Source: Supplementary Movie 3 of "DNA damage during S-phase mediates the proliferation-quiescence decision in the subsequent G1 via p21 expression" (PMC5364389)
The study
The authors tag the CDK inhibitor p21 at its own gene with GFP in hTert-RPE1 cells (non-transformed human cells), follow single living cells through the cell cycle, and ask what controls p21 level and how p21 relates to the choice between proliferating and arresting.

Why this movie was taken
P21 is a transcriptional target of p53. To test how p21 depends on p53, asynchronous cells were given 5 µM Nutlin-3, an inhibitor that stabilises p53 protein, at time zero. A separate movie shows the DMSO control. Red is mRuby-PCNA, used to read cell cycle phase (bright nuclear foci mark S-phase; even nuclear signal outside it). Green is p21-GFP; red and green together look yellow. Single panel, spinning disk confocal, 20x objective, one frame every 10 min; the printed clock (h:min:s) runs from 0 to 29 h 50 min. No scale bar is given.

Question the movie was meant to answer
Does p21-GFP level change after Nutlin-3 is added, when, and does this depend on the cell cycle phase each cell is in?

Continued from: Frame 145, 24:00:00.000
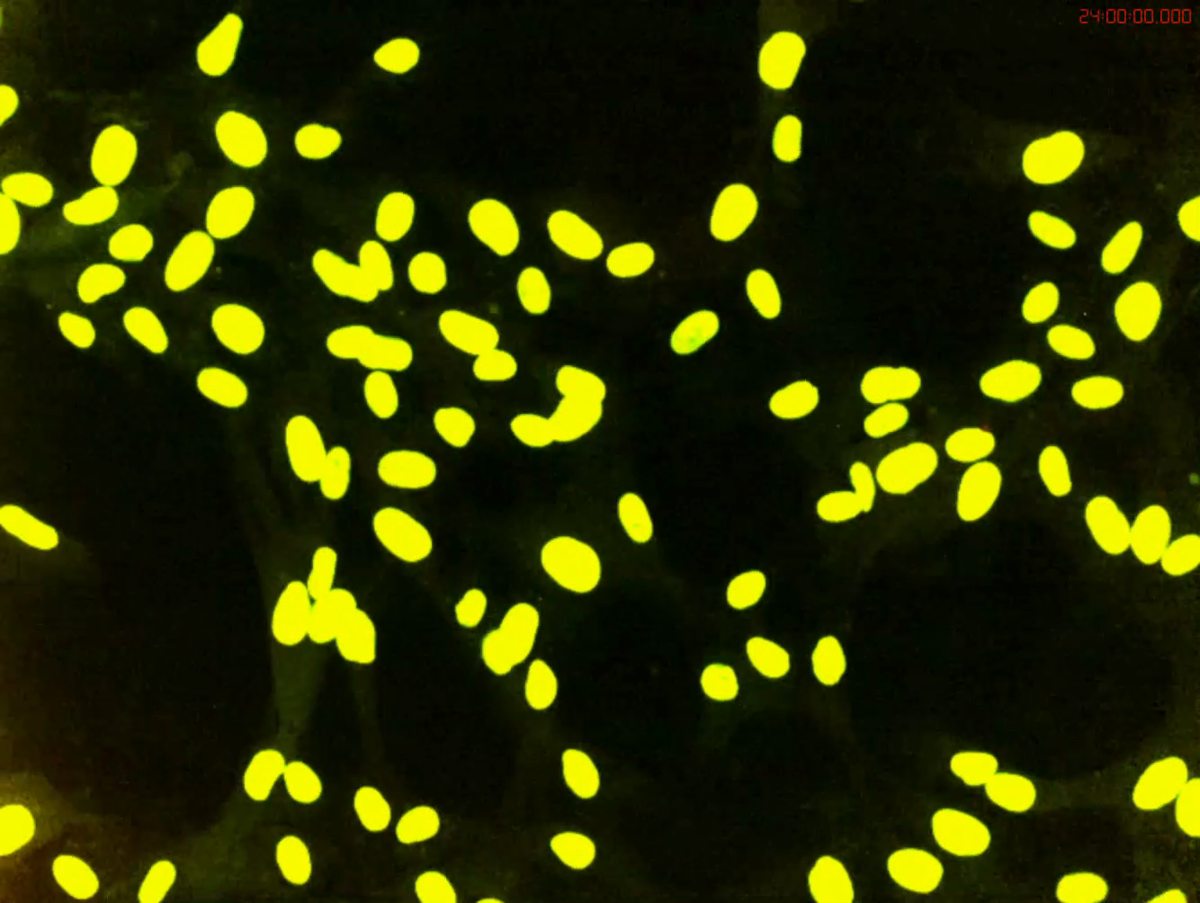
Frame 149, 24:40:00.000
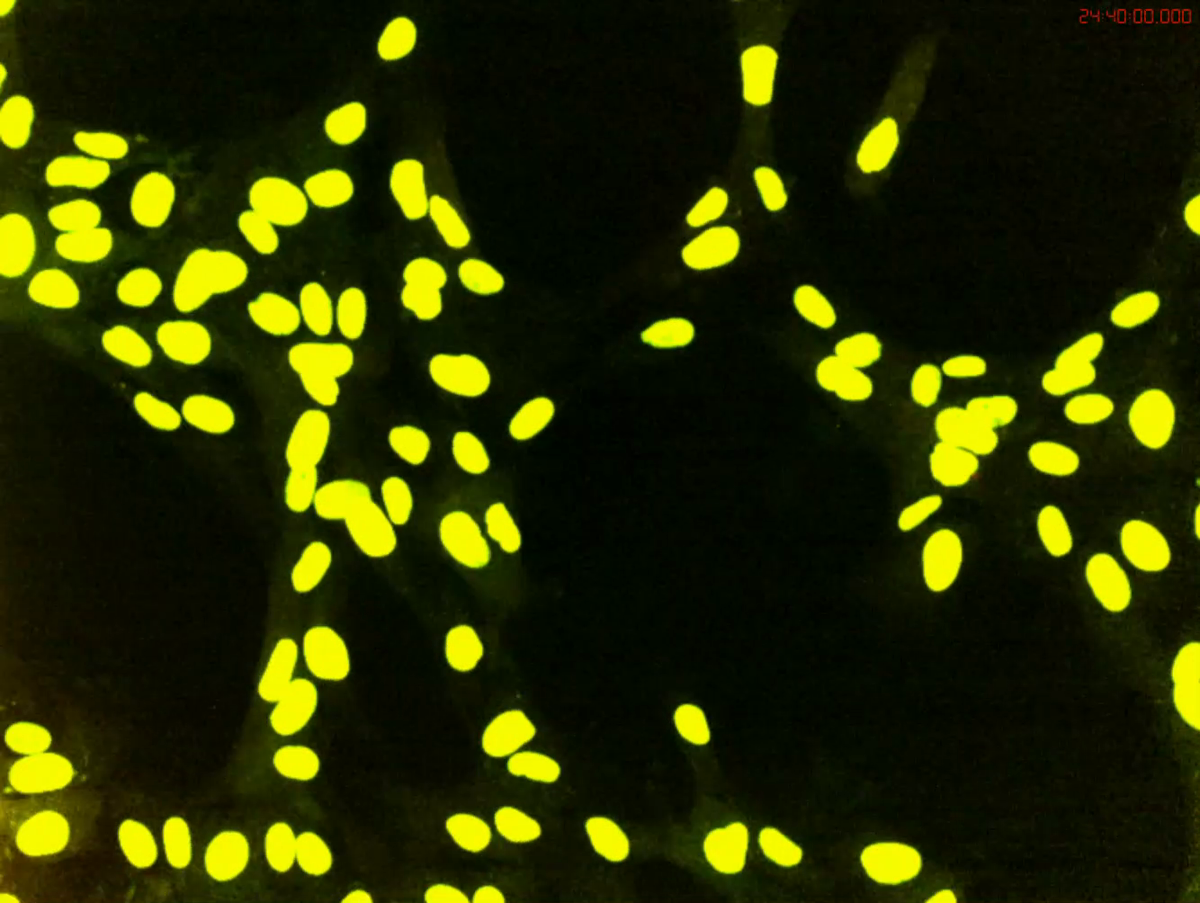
The p21-high layer is under tension and pulling apart into separate groups. The row of nuclei bridging the upper central group to the upper strand was intact at 24:30 but had broken by 24:40: the two middle nuclei sprang apart in opposite directions, and the one on the central side became thin and crumpled. Such fast, opposed recoil fits release of contractile tension better than crawling, and no field shift could produce it.

The four nuclei left by the earlier broken bridge were drawn into the lower strand within about 20 minutes, while the right-hand group bunched up. Crawling or spreading also continues: the tight cluster in the lower central strand loosened, and its nuclei now occupy the formerly bare stretch. A lone cell in the upper gap moved toward the upper strand and became spindle-shaped, by migration or retraction.

The curved mass separated into distinct nuclei, confirming crowding. p21 stays near display saturation, with no visible replication foci or mitosis.

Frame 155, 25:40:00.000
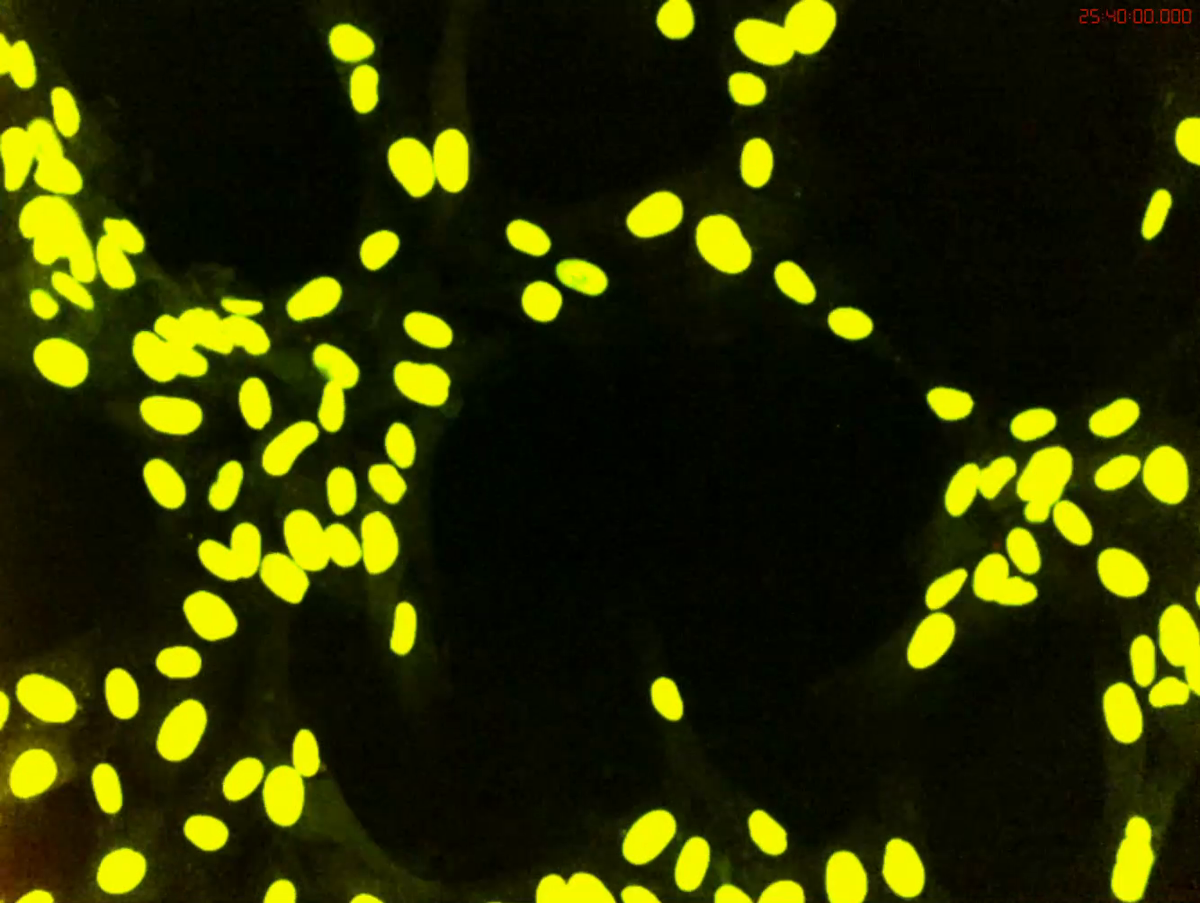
The p21-high layer keeps tearing and reconnecting, so these arrested cells remain contractile and adhesive. The newest failure came between 25:30 and 25:40: the sheet of the upper central group parted abruptly, leaving bare space where several nuclei had been, with crumpled nuclei piled on both sides. That repeats the fast collapse at 22:10 and again suggests recoil under actomyosin tension; respreading would show that the cells survived. The diagonal strand toward the lower cells broke earlier, between 24:50 and 25:00, then its nuclei were drawn back into the central group over about 30 minutes.

One link recovered. Nuclei lined up again between the central group and upper strand by 24:50, so the break I described may have left cell bodies connected. The lone cell in the upper gap joined that strand by about 25:20 as its faint trailing tail disappeared, favouring migration or retraction toward neighbours. The chain to the right-hand group then stretched into single file.

p21 stays near saturation, with no visible replication foci or mitosis.

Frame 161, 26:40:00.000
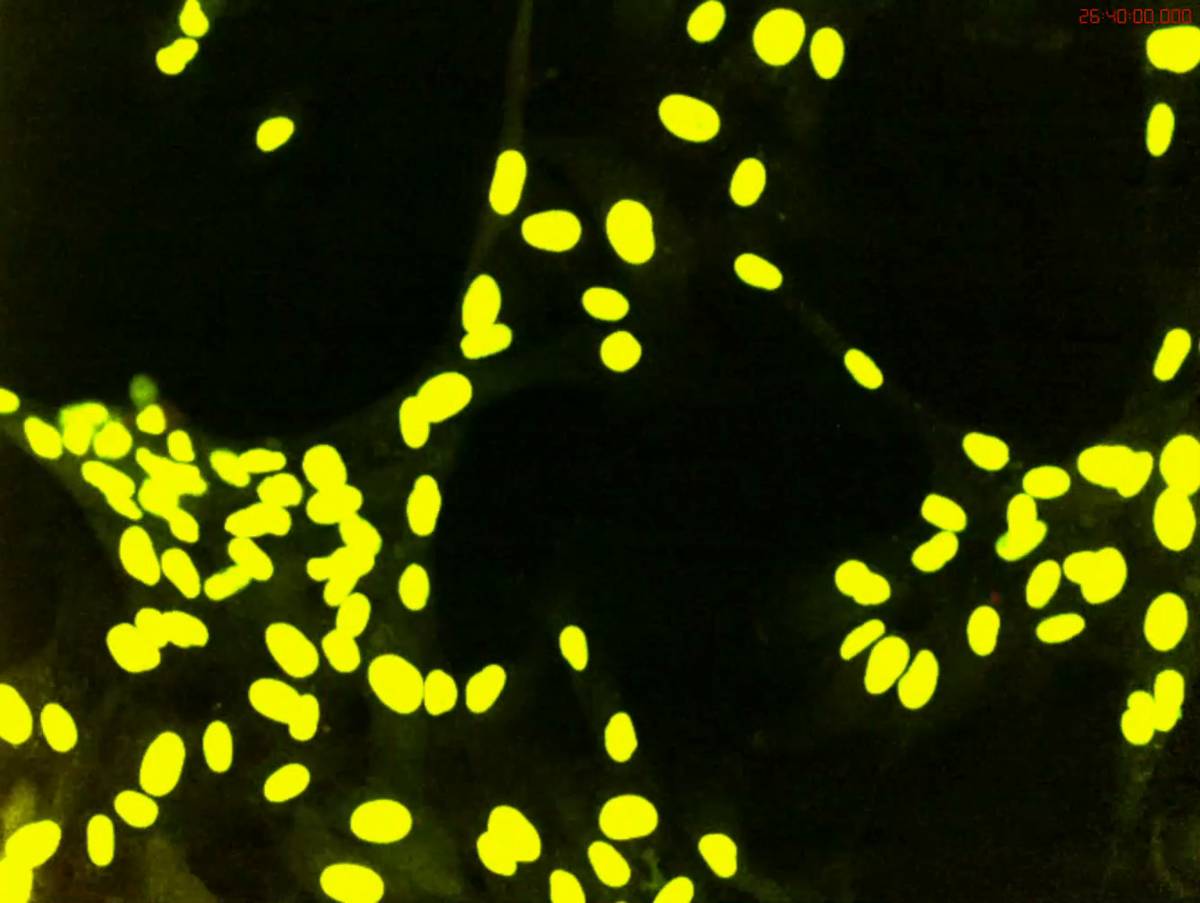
The p21-high sheet healed from the last tear and then failed again. The cells crumpled at 25:40 mostly regained smooth, separate nuclei by about 26:10 and relinked the two torn sides, so many survived and respread. Between 26:30 and 26:40 that strand collapsed: its nuclei left bare space and piled up, narrow and folded, against the group below. This repeated abrupt collapse suggests that respreading rebuilds actomyosin tension faster than it secures anchorage, though neither is labelled.

The release extended further. A lone cell and its neighbour at the upper strand sprang apart in the same ten minutes, the neighbour ending beside the central group. Slower retraction had already gathered the right-hand group's lower chain, while its bridge to the upper strand persists in single file.

A few weaker, blurred nuclei at the pile's edge, one first blurred at 26:30, could be cells lifted out of focus or dying. p21 otherwise stays near saturation, without visible replication foci or mitosis.

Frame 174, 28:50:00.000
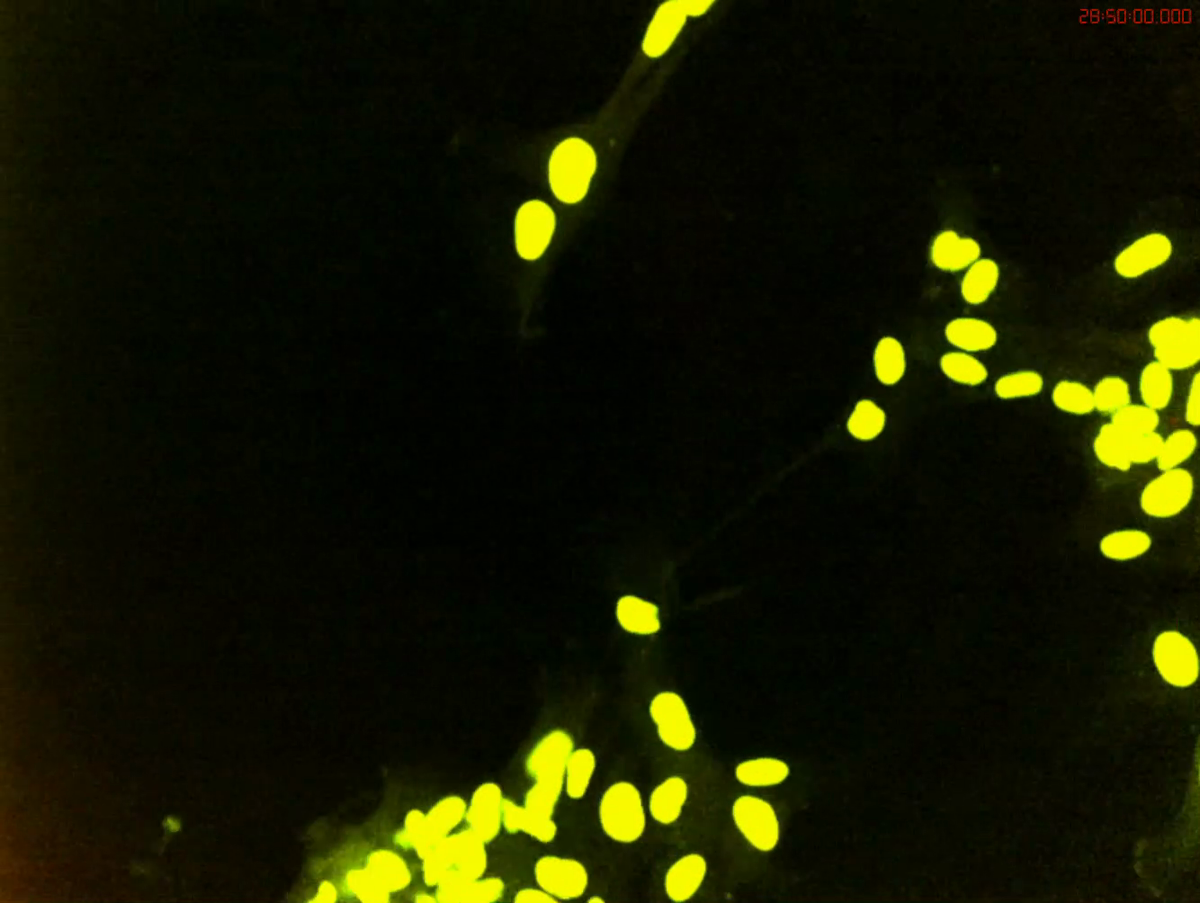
The p21-high layer healed once more and then suffered its largest collapse. Until about 28:10 the cells piled up at 26:40 opened into smoother, more separate nuclei, and the right-hand group's lower chain stretched across to relink with the central group. By 28:30 that broad sheet, dozens of nuclei, had recoiled into a crumpled heap at the lower edge, leaving bare space. The upper strand barely moved, so this is not a field shift. Reconnection probably rebuilt actomyosin tension until anchorage failed.

Two upper cells were left on a tapering strand, while others drew into the right-hand group, whose remaining link upward was lost by 28:50. A fine tether, probably stretched cell body, still crosses toward the lower group.

Blurred nuclei on the heap partly regained sharp outlines by 28:50, favouring cells lifted out of focus over widespread death, although one small fragment remains behind. Fewer nuclei reflects retraction beyond view, not p21 loss: the remaining cells stay near saturation, without visible replication foci or mitosis.

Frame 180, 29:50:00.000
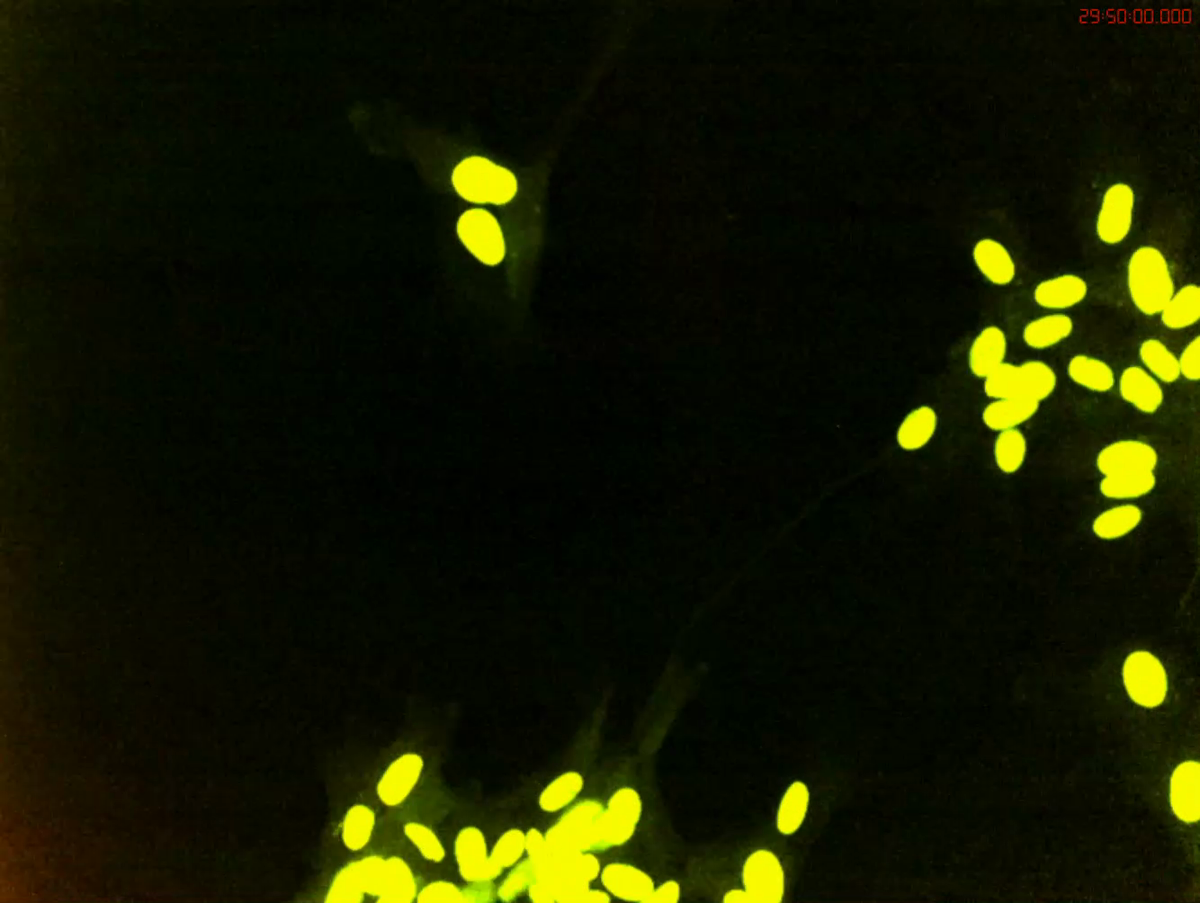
The arrested cells spent this last hour regrouping gradually, with no further abrupt collapse. In the right-hand group, the chain of nuclei folded inward until about 29:30 and then loosened into a compact cluster of mostly smooth nuclei, consistent with contraction followed by respreading. The cell at the tip of the lower group drew back into the heap by about 29:30. Its fine tether to the right-hand group lengthened but held, so the cells still adhere to each other. Broad cell-body extensions now project from the heap's edge, and some outer nuclei have separated, so many heaped cells are evidently alive. The upper pair's trailing strand thinned as a new protrusion spread on the opposite side, favouring crawling.

p21 remains near saturation, with no visible mitosis; at this brightness replication foci could be hidden. Over the movie, p21 rose from about 1:30-2:30 in most non-replicating cells, and in replicating cells only around the loss of PCNA foci. The DMSO cells stayed mostly low in p21 and kept replicating, so Nutlin-3 is the likely cause. This fits p53-driven synthesis opposed by S-phase destruction, though p53 and degradation were not measured here, and saturation prevents judging the final level.

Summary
P21 inhibits cyclin-CDK complexes, so its level helps decide whether a cell proliferates or arrests. Nutlin-3 blocks MDM2 from binding p53, which should stabilise p53 and drive p21 transcription. At time zero most nuclei showed PCNA with little p21-GFP, and about ten already held p21. Nothing dependable changed in the first 30 minutes. In most cells without PCNA foci p21 began to climb between 1:30 and 2:30, and it was obvious by 3 h, while cells with foci stayed low. By 8:10 over three quarters of nuclei were p21-high and fewer than twenty were PCNA-dominated. These joined one by one as their foci disappeared. The last holdout was beginning to accumulate p21 at 19:30 and was clearly p21-dominated by 21:20. Cells kept dividing, many with visible p21, until 12:20-12:50; I found no division later, consistent with sustained arrest. The p21-high layer showed a first small recoil at 15:40 and from 22:10 repeatedly tore, recoiled and respread, leaving separate groups by 29:50.

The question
P21-GFP rises after Nutlin-3, and the timing depends on cell cycle phase. Sixteen followed nuclei lost their PCNA foci between 1:50 and 7:50; p21 was low before and rose within 30 minutes in all, reaching a median of about five times its earlier level after 90 minutes. One that lost its foci at 0:50, before the response, stayed low for 90 minutes. In the DMSO movie, 20 nuclei leaving S-phase gained far less, and most cells stayed low in p21 and kept replicating to the end. So the rise is drug-dependent, and S-phase holds it back. This fits p53-driven synthesis opposed by CRL4-Cdt2 destruction of p21 on DNA-loaded PCNA, known from other work (PMC8871960), but p53 and degradation were not measured. G1 and G2 responses could not be separated reliably, and saturation hides final levels and late foci.

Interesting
The layer tore repeatedly, and crumpled cells often respread. In the DMSO field nuclei rose from about 40 to 150, and I saw no comparable tear. Weakened anchorage under actomyosin tension, or arrest leaving too few cells to fill gaps, could explain this. I am confident of the recoil but unsure of its cause; one field per condition was compared. Label actin and adhesions, add a myosin inhibitor, and use p21-null and p53-null cells.

One smooth, dim cell stayed PCNA-dominated from at least 12:00 until after 18:00, apart from about half an hour out of view, while neighbours a few cell widths away rose. It may have had a prolonged S-phase or late p53 activation. Combine live p53 and p21 reporters with EdU pulses and higher magnification.

Cells with clear p21 still divided as late as 12:50. They may have been committed to mitosis before p21 became high enough, or p21 may arrest G2 weakly. Track cyclin B1 and CDK2 activity with p21 in the same cells.

Signal in the PCNA channel rises with p21-GFP in single nuclei in both movies, so bleed-through or display processing probably adds to it, and PCNA cannot be judged in p21-bright nuclei. Cells carrying only p21-GFP would test this.

